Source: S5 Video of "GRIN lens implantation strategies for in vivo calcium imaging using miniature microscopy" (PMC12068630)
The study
A surgical protocol paper. The authors describe how to implant GRIN relay lenses in the mouse brain, with full, partial or no aspiration of overlying tissue, so that neurons in deep regions can be imaged with head-mounted one-photon miniature microscopes. They give example recordings from several regions.

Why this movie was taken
It is the example raw recording from dorsal hippocampal CA1 (dCA1), related to Fig 5M. The view is through a relay lens 1 mm in diameter and 4 mm long, with the UCLA Miniscope V4; for this lens size the protocol removes overlying tissue by aspiration. Mice were six to eight weeks old at surgery. The single grey channel is raw fluorescence from a calcium indicator, brighter when calcium rises; the exact indicator, virus and mouse line are in a supplementary table not seen here. It is one panel, before motion correction or cell extraction. Frame rate, scale and the animal's behaviour during this clip are not stated; about half of the file's 1000 frames are distinct.

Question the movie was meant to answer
What does raw calcium imaging of dCA1 look like through this implanted lens, and can individual active cells be seen?

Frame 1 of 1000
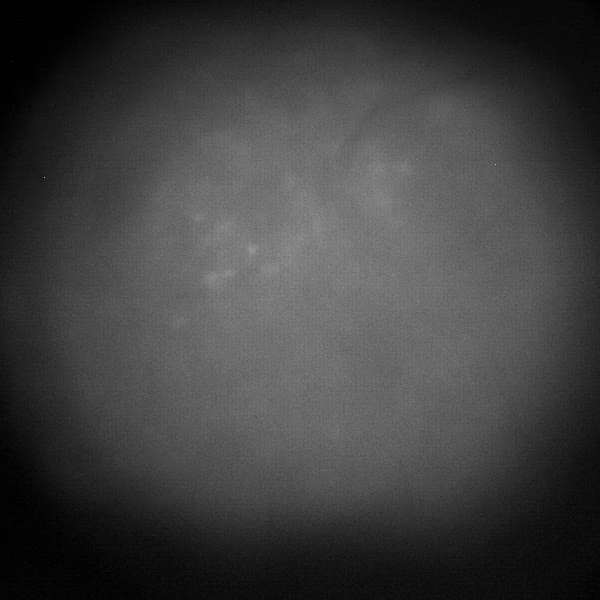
Dorsal CA1 is a densely packed sheet of pyramidal neurons, interspersed with inhibitory interneurons, lying just beneath the fibres of the alveus; the overlying cortex was aspirated so that the lens could look down on it. CA1 pyramidal cells are driven by CA3 and entorhinal inputs, and in other work they fire sparsely, often in bursts tied to the animal's location. Each burst opens voltage-gated calcium channels, calcium floods the soma, and the indicator brightens within a fraction of a second, then fades more slowly as pumps and buffers clear the calcium. The recording therefore asks whether single cells can be seen switching on and off.

At this moment only a few cells stand out: a loose cluster of about half a dozen compact, soma-like spots, with vaguer patches nearby that are probably deeper or out-of-focus cells. Most of the labelled population is presumably near resting calcium, merging with neuropil into a diffuse glow that one-photon light cannot section away. A faint dark oblique band beside the vaguer patches may be a blood vessel absorbing light. One frame cannot tell whether the bright cells have just fired or simply carry more indicator or a higher resting calcium; only their changes over time will.

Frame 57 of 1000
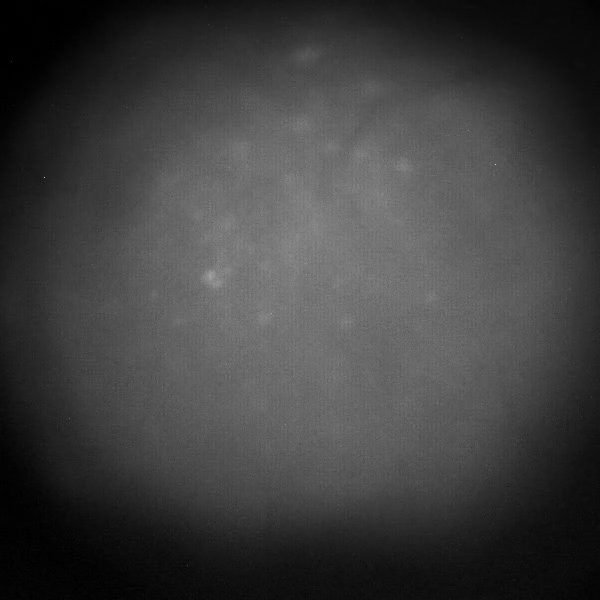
The active set of CA1 cells has turned over, which answers the question left open in the first frame: at least some of those bright cells were signalling, not just heavily labelled. The compact cell at the centre of the original cluster fades steadily into the background, as expected when firing stops and pumps and buffers clear its calcium. Its close neighbour does the opposite, brightening in the second half of the interval and staying bright, perhaps through repeated bursts; its lobed outline may be two adjoining somata. A cell beside the dark band rises and then partly fades, while others appear later, scattered across the field.

Such opposite, staggered changes argue against motion or a focus shift as the sole cause, although a small focus change could help reveal some cells. In other work, neighbouring CA1 pyramidal cells often have unrelated place fields, so this scattered recruitment is plausible, but behaviour is unknown here.

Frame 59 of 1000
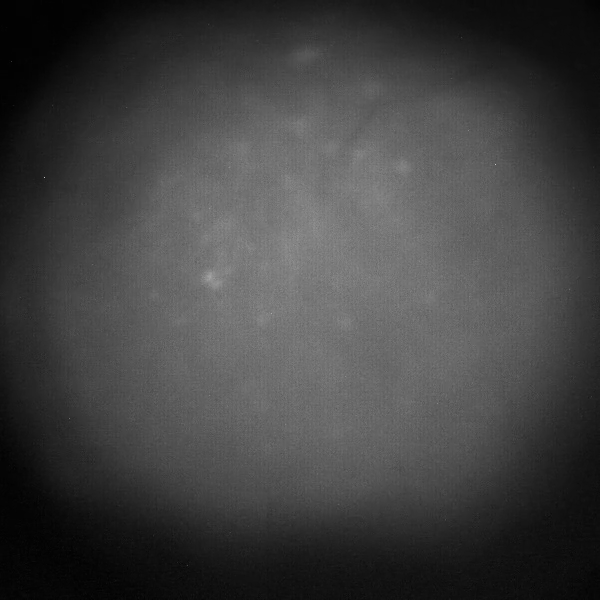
The same set of CA1 cells stays active across this very short step, and no cell clearly switches on or off. The lobed bright cell, or pair of cells, holds its signal, and the cell near the dark band and the two small cells below the original cluster are still there. That persistence is expected: indicator signals in other recordings typically take hundreds of milliseconds or longer to fade, so a cell that has stopped firing can still look lit one or two frames later.

Several small cells look softer, and the faintest, far from the cluster, nearly merges with the diffuse glow, while the glow itself lifts slightly. The loss of contrast is small, about 2% for a typical lit cell, so slight movement of the brain relative to the lens is a likelier cause than simultaneous calcium clearance. The glow lifts by a similar few percent in the half of the field with few active cells, and even the dark margin outside the lens brightens, so a flicker of illumination or camera level explains it better than a change in neuropil activity.

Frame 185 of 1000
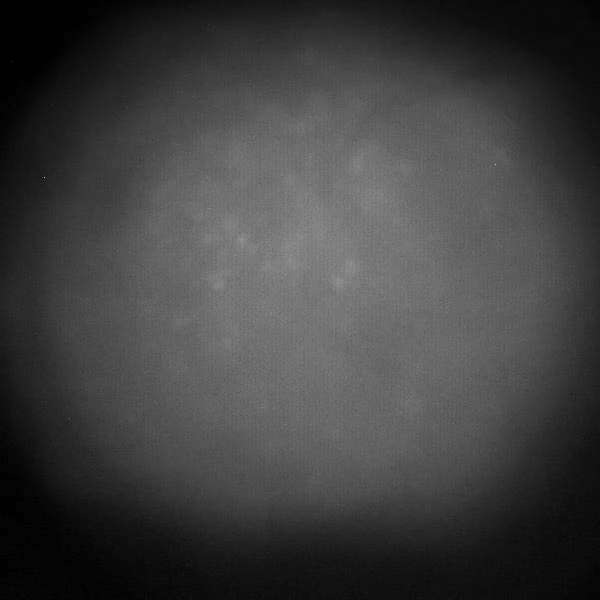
The active CA1 set turns over again, and now the order is readable. The lobed bright cell dims first, while a cell beside the dark band peaks and a new cell lights up in the middle of the field. Those two then fade over a longer stretch, as do the small cells below the original cluster. After a lull with few distinct cells, a close pair to the right of the cluster emerges faintly and then brightens, and another compact cell appears within the cluster. Fading probably reflects calcium clearance after firing slows; the newcomers have probably just burst.

In the lobed structure, the upper part has lost its prominence while the lower remains, which favours two adjoining somata with separate activity, although slight tissue movement could contribute. The pair brightening together may share input, but one coincidence cannot show that, nor can scattered light between neighbours be excluded. The lull may also include some defocus, since many cells soften together.

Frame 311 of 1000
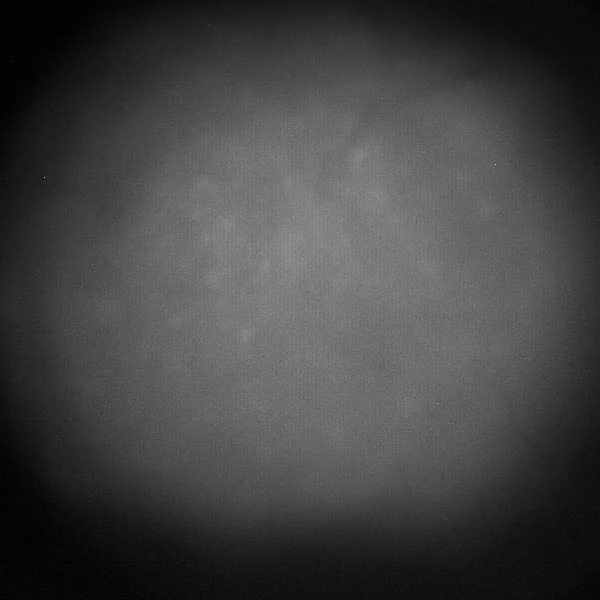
Activity in CA1 passes from the cells lit at the start to others, usually one or two at a time rather than in a population-wide burst. The compact cell within the cluster loses its contrast first. As it fades, a neighbour lights briefly just below and to its right, at the place of the bright central cell of the first frame, and is dim again within about 30 frames. Its position matches so closely that it is almost certainly the same neuron firing again. The close pair fades more gradually, its lower member outlasting the upper before both sink to a faint residue, probably as calcium is cleared. The pair's unequal decay suggests two separately active somata, even if they share some input.

A cell beside the dark band first sinks to a vague patch, then brightens strongly, stays bright for a while and is now partly dimmed. It lies about where an earlier cell rose and fell, so it is probably another returning neuron; re-entry into a place field could cause such returns, but behaviour is unknown. As it dims, a compact cell below the cluster becomes distinct, presumably after a recent burst. Slight defocus may soften neighbours, but cannot easily explain these opposite changes.

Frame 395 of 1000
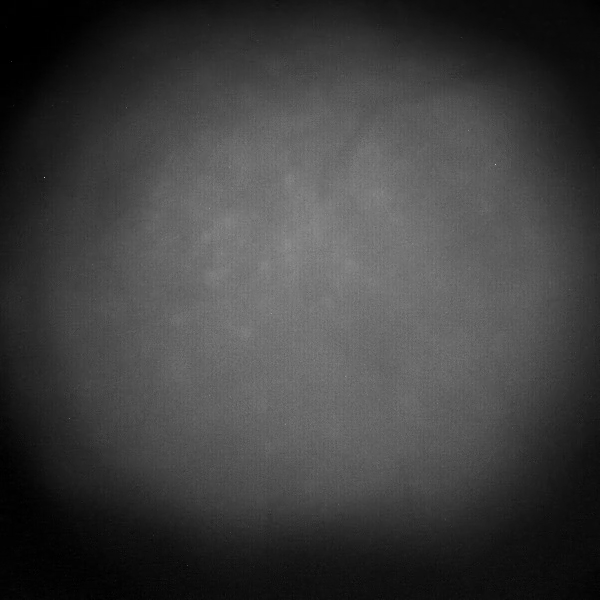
CA1 is in a quieter stretch, with activity still passing between single cells and no population-wide burst. The neuron beside the dark band, already dimming, sinks steadily into the diffuse patch around it and does not recover. That patch remains, so it is probably neuropil and out-of-focus cells, not this soma's own signal. The compact cell below the cluster takes a different course: it loses almost half its contrast by mid-interval, then brightens again and is still distinct at the end. A few further spikes probably topped up its calcium before it had cleared.

Against the general decline, three weaker signals come and go in turn. A small cell right of centre shows early and is lost by mid-interval; a cell above the cluster then emerges and fades; finally one to the right of the cluster strengthens, peaks late and is already softening. Their low contrast could reflect few spikes, deeper somata or sparse indicator. Sharpness also varies slightly, so small focus shifts may exaggerate them, but their staggered timing favours separate calcium events. The cluster's persistent patches may carry high baseline fluorescence or sustained activity.

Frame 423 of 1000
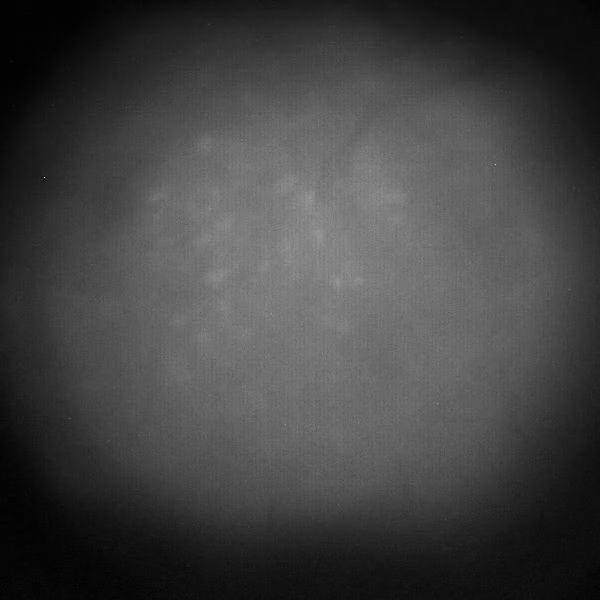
The quiet stretch ends: CA1 recruits more cells in this short interval than at any earlier step, with activity overlapping rather than passing from one cell to the next. A cell at the lower edge of the cluster leads, brightening around mid-interval and then softening slightly. A signal beside the dark band follows, then compact cells in the middle of the field and a close pair to their lower right, which strengthens right at the end. Last, a cell above the cluster becomes distinct. Meanwhile the weak cell that was peaking to the right of the cluster fades.

The rising cells have probably just fired, their calcium entry outpacing clearance. A shared increase in CA3 or entorhinal drive, or a change in behaviour, could recruit many together, but neither is measured here. Better focus may also sharpen several cells at once; the staggered onsets and the early cell's softening make it an incomplete explanation. Most of the field remains diffuse, so this is partial recruitment, not a population-wide burst.

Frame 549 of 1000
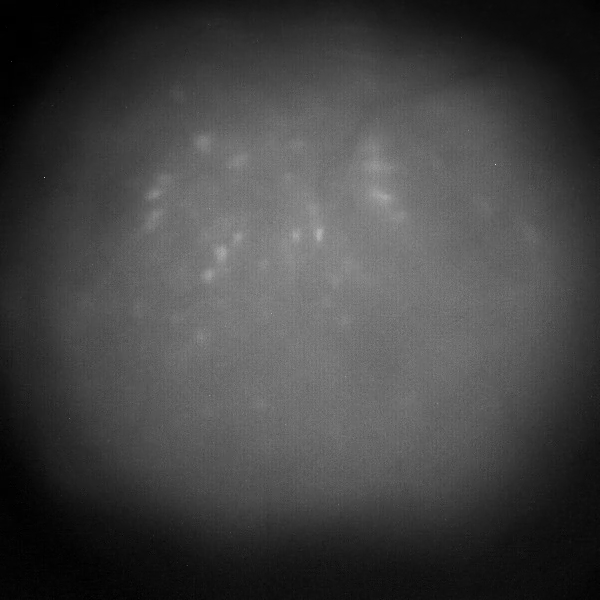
CA1 enters its broadest recruitment so far: clearly lit cells rise from about eight to more than twenty within some 25 frames, and the number climbs to a crest past mid-interval. Cells switch on almost together beside the dark band, in mid-field, at the left edge and below the cluster; the left-edge and band-side cells become some of the strongest signals. The diffuse glow over this active half rises too, more than in the rest of the field, so neuropil or out-of-focus cells probably join in. Such overlap fits a shared rise in CA3 or entorhinal drive or a change in behavioural state; neither is measured. The vessel-like band keeps its contrast while most cells come on, which argues against focus as the main cause, though slight sharpening may contribute later.

Turnover continues inside this wave. The cell above the cluster and the left member of the lower-right pair lead and fade; the former returns at the end. One mid-field soma peaks and dims as its right-hand neighbour, lit early and then nearly lost, returns and outlasts it. Late on, three close cells to the left of this pair light up in turn: the middle one, then the upper, then the lower. One pass does not establish a travelling wave. Beside the dark band, the upper signal fades as a cell below it brightens, so that patch holds at least two sources.

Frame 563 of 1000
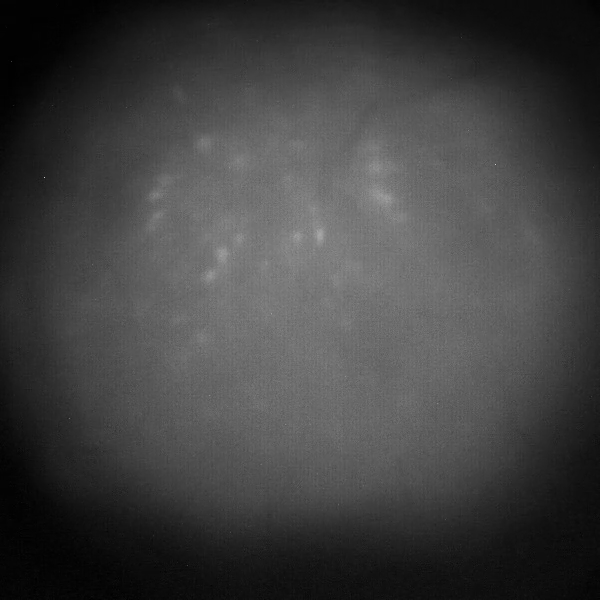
CA1 keeps essentially the same active set across this short step while its signals run down: no new cell clearly switches on and none shuts off. The right-hand soma of the mid-field pair stays the sharpest signal, though about a sixth dimmer than before. All three cells of the trio to its left lose between a tenth and a quarter of their contrast, the lower one least. The lower cell beside the dark band holds best. Smooth, graded losses of this size fit calcium clearance and indicator decay after the recent wave of firing; cells that hold better may be receiving further spikes, which the images cannot show directly.

The faintest cells, in the lower part of the active area, sink toward the background with the rest. The field shifts by only about a pixel and the dark band keeps nearly the same contrast, so brain movement or defocus probably contributes little. Even so, the shared decline does not show that all these neurons fell silent together, because each may have stopped firing at a different time earlier.

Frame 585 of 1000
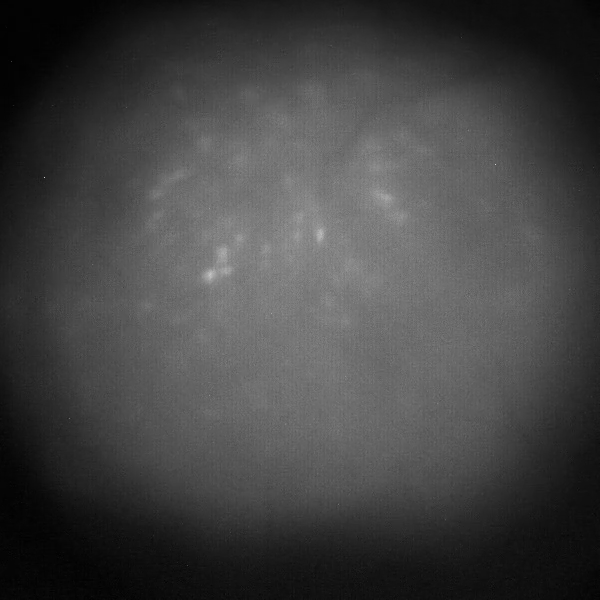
CA1 recruits a second broad set, with clearly lit cells rising from fewer than twenty to nearly thirty in this short interval. Some lie next to cells already lit. The lower member of the trio brightens strongly to become the strongest signal, while the middle one dips and then recovers. A new cell emerges just to the right of the lower member and strengthens through the second half, probably as its own burst brings in calcium; it resolves as a separate spot, so scattered light alone is unlikely.

Other recruits are far from these: weak soft cells come up along the upper edge and at the lower left of the active area. In the mid-field pair, the left soma fades while the right one brightens further, again separating their calcium signals. Late on, faint cells appear above the fading soma and between the pair and the trio. At the left edge, a streak extends from an already lit cell; this is probably another soma, stretched by off-axis lens blur, though a process is possible.

Beside the dark band, the upper signal weakens while the lower is renewed at the end. Declines among the new onsets favour separate calcium events over focus alone. Widespread recruitment close in time suggests a shared rise in input, but this is unproven.

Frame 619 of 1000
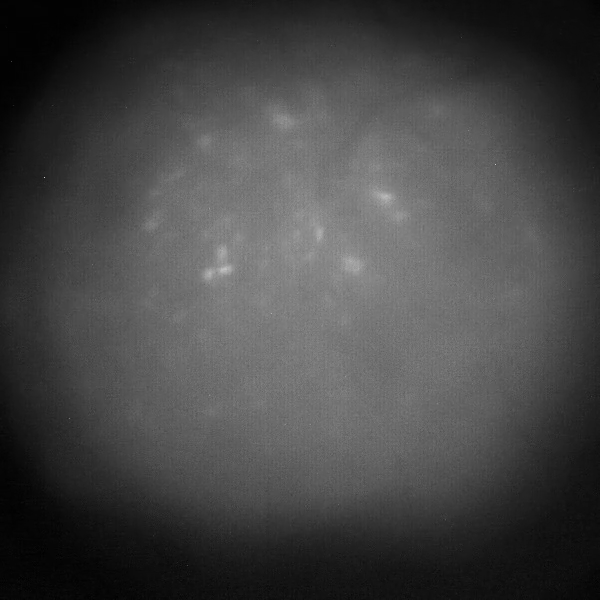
CA1 passes the crest of this recruitment and keeps turning over its active set, fewer cells being lit at the end than at the start. Below and to the right of the mid-field pair, a broad soma-like signal, at first barely above the glow, climbs through the interval and ends among the strongest. Such a prolonged rise suggests calcium from repeated spikes accumulating faster than it is cleared; its soft outline fits a deeper, out-of-focus cell, or two cells overlapping. A cell at the upper edge of the active area brightens steadily over the same period, and the lower cell beside the dark band gains more than half again in contrast, so it too is probably firing repeatedly.

Beside the trio, the recently recruited right-hand cell overtakes its lower neighbour, which dims. That reversal supports a separate calcium source rather than light scattered from the neighbour. The right-hand mid-field soma, bright for a long stretch, loses about a third of its contrast, probably as firing slows.

At the left edge, the streak weakens while a cell below it brightens. These opposing changes argue against focus alone, although slight defocus may soften the faintest cells.

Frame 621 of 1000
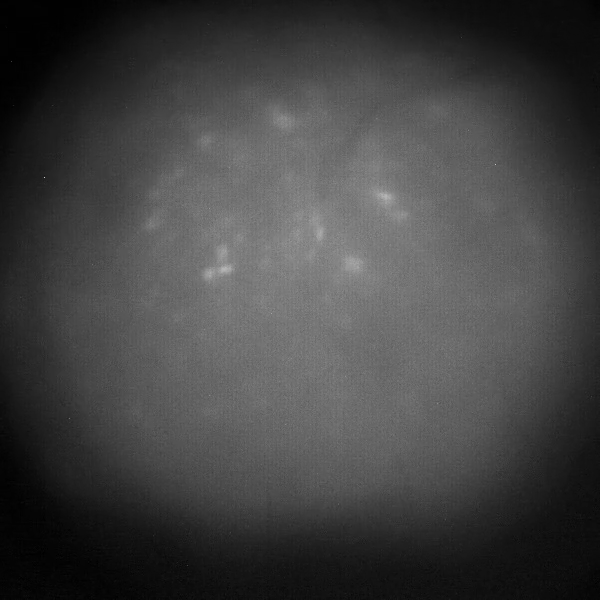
CA1 keeps the same active set across this very short step, with no cell clearly switching on or off. The broad cell below the mid-field pair, the trio's lower member with its right-hand neighbour, and the cells beside the dark band all stay lit. This fits calcium and indicator signals that outlast the spikes behind them; the images cannot tell whether these neurons are still firing.

The diffuse glow drops by about 4%, equally over the active cells and over the half of the field with few of them, while the cells themselves lose only about 2% of their contrast. So quick and uniform a change is likelier to be illumination or camera level than a dip in neuropil calcium, which should follow the slower decay seen in the cells. A faint patch just above the right-hand mid-field soma looks a little clearer, but the change is too small to call a new calcium event. At the left edge, the weakened streak now looks more like separate soft patches, so it may contain more than one soma rather than the single stretched cell suggested earlier.

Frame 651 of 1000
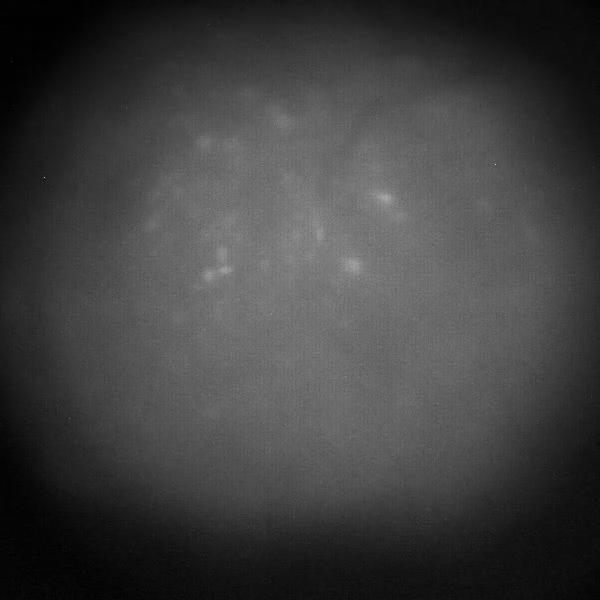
CA1 is mostly winding down here, with few new cells replacing those that fade. The trio's lower member and its right-hand neighbour dim gradually together, as do the cell at the upper edge of the active area, the right-hand mid-field soma and the cell at the left edge. Slow, graded losses like these fit calcium clearance as firing lessens. Slight defocus could contribute, because so many cells soften at once.

Defocus is not the whole explanation. The broad cell below the mid-field pair holds its signal and looks slightly stronger around mid-interval, probably sustained by further spikes. The main cell beside the dark band also stays bright while its fainter lower-right companion sinks toward the glow, suggesting a separate calcium source there.

Two weak recruits appear. A diffuse patch to the right of the small upper-left cell emerges around mid-interval and persists, and a small spot just inside the left edge comes on slightly later. They may be deeper somata with modest calcium entry, but their contrast is too low to be sure.

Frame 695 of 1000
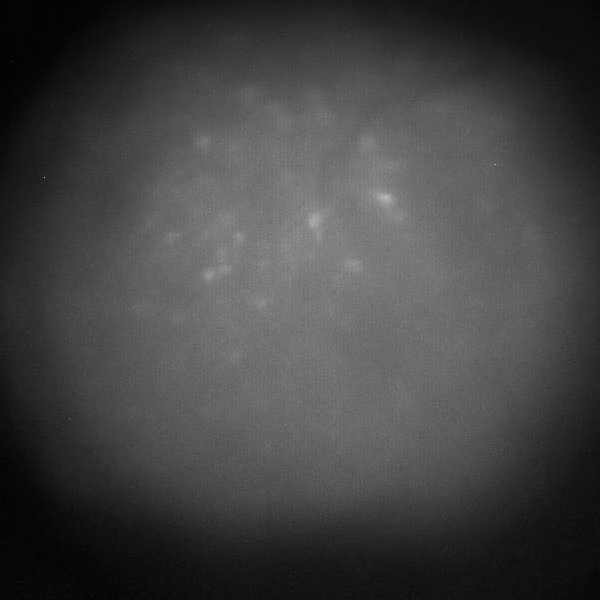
CA1 starts recruiting again after the wind-down, with cells switching on at different times while older signals decline. A small cell below and between the mid-field pair and the trio appears first, peaks around mid-interval and then softens. Just above the right-hand mid-field soma, a second cell rises for longer, becomes the strongest of the newcomers and is still bright. It lies where a faint patch was seen earlier, so that patch probably did contain a soma, now accumulating calcium from repeated spikes; the soma below it meanwhile sinks toward the glow. Last, the trio's upper member, which had faded, lights up again, with weaker cells toward the left edge and above the main cell beside the dark band; sharper focus at the end may exaggerate the weakest.

The broad cell fades, probably as its firing slows, and so does the cell at the upper edge. The trio's right-hand neighbour dims steadily while the lower member dips and recovers, separating their calcium signals again. The main cell beside the dark band grows a little brighter, which argues against a general change in focus or illumination. The diffuse recruit beside the small upper-left cell has nearly gone, while that cell itself dips and then recovers.

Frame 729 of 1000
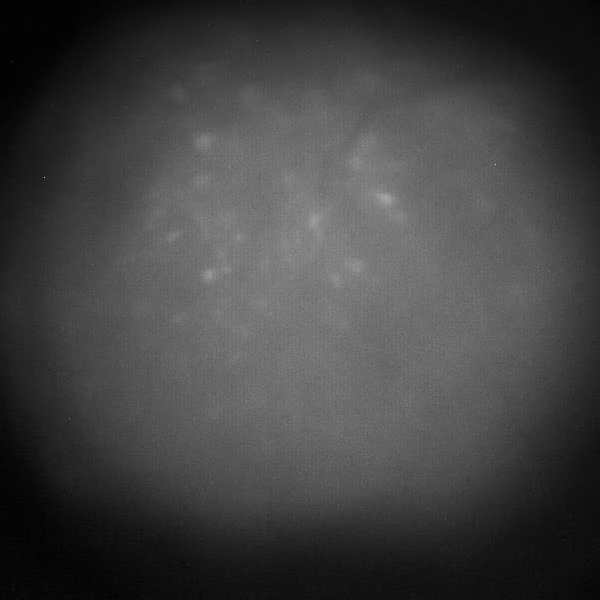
CA1 hands activity on again: the last recruits decline first, then several new cells switch on in separate places during the second half. The newcomer just above the right-hand mid-field soma dims gradually from early on, while the small cell below and between the mid-field pair and the trio sinks into the glow. Both losses fit calcium clearance after firing slows. The trio's lower member strengthens by about half, then eases but stays lit, as its right-hand neighbour and the recently returned upper member weaken.

The small upper-left cell holds and then builds in the second half, probably through further spikes. Weak cells also emerge just below it and toward the upper edge. A clearer pair of recruits appears above the main cell beside the dark band and at the lower left of the broad cell, which itself remains visible. Their soft, modest signals suggest few spikes or deeper somata. The near-simultaneous onsets could reflect a shared rise in input, or partly a focus shift, although the earlier newcomer's continued dimming argues against focus alone.

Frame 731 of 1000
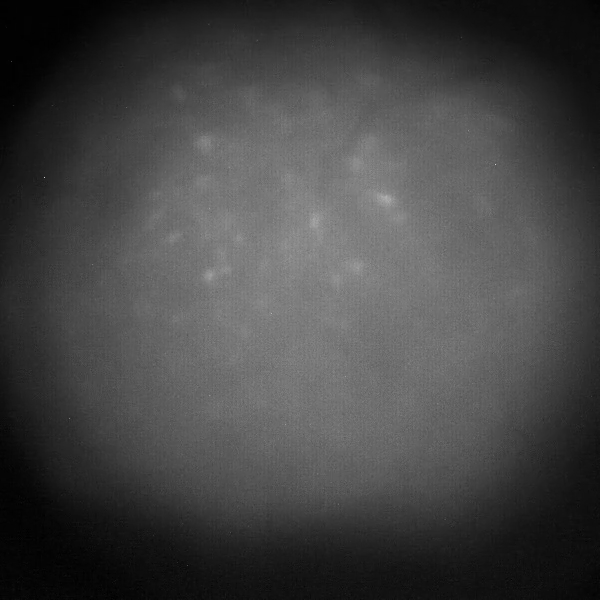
CA1 holds the same active set across this very short step, with no cell clearly switching on or off. The main cell beside the dark band and its lower-right companion, the newcomer just above the faded right-hand mid-field soma, the trio's lower member and the small upper-left cell all stay lit. So do the two latest recruits, above the main cell and at the lower left of the broad cell. Their persistence makes a single-frame flicker unlikely and fits calcium and indicator signals that outlast the spikes behind them, though continued firing cannot be excluded.

The recruit beside the broad cell and several faint cells lose a little contrast, about 2% for a typical cell, as the diffuse glow lifts by 4–5%. The glow lifts just as much where few cells are active, so a brief change in illumination or camera level is likelier than neuropil calcium, and the softening is too slight to show simultaneous calcium clearance. At the left edge, one faint patch looks marginally clearer, too little to call a calcium event.

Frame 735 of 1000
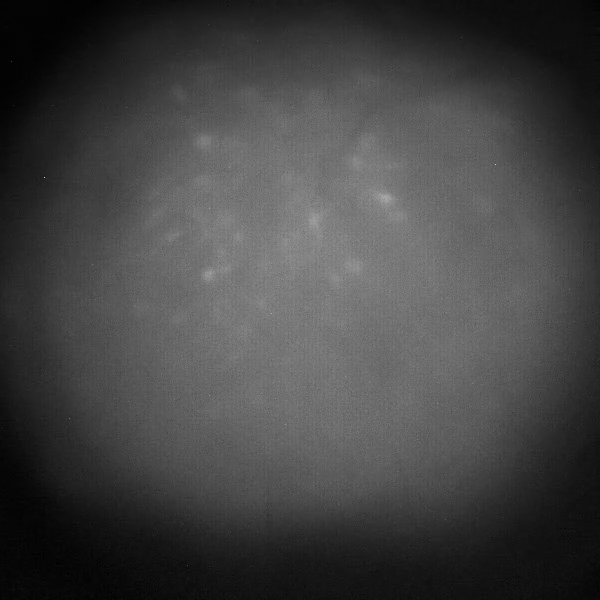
CA1 keeps the same active set across this very short step, with no cell clearly switching on or off. The main cell beside the dark band, its lower-right companion, the trio's lower member and the small upper-left cell all stay lit, as expected when calcium and indicator signals outlast the spikes behind them. The recruit at the lower left of the broad cell also persists, which strengthens the case that it is a real, if weak, source.

The newcomer above the faded right-hand mid-field soma, the broad cell and the cell at the left edge look a little softer, in line with declines already under way, so calcium clearance probably contributes. The field also shifts by about a pixel, and the glow rises and falls within a few frames across the whole view, as a brief illumination or camera change would make it. The loss, around 6% for a typical lit cell, is too small and too widely shared to show that any one of these neurons has stopped firing.

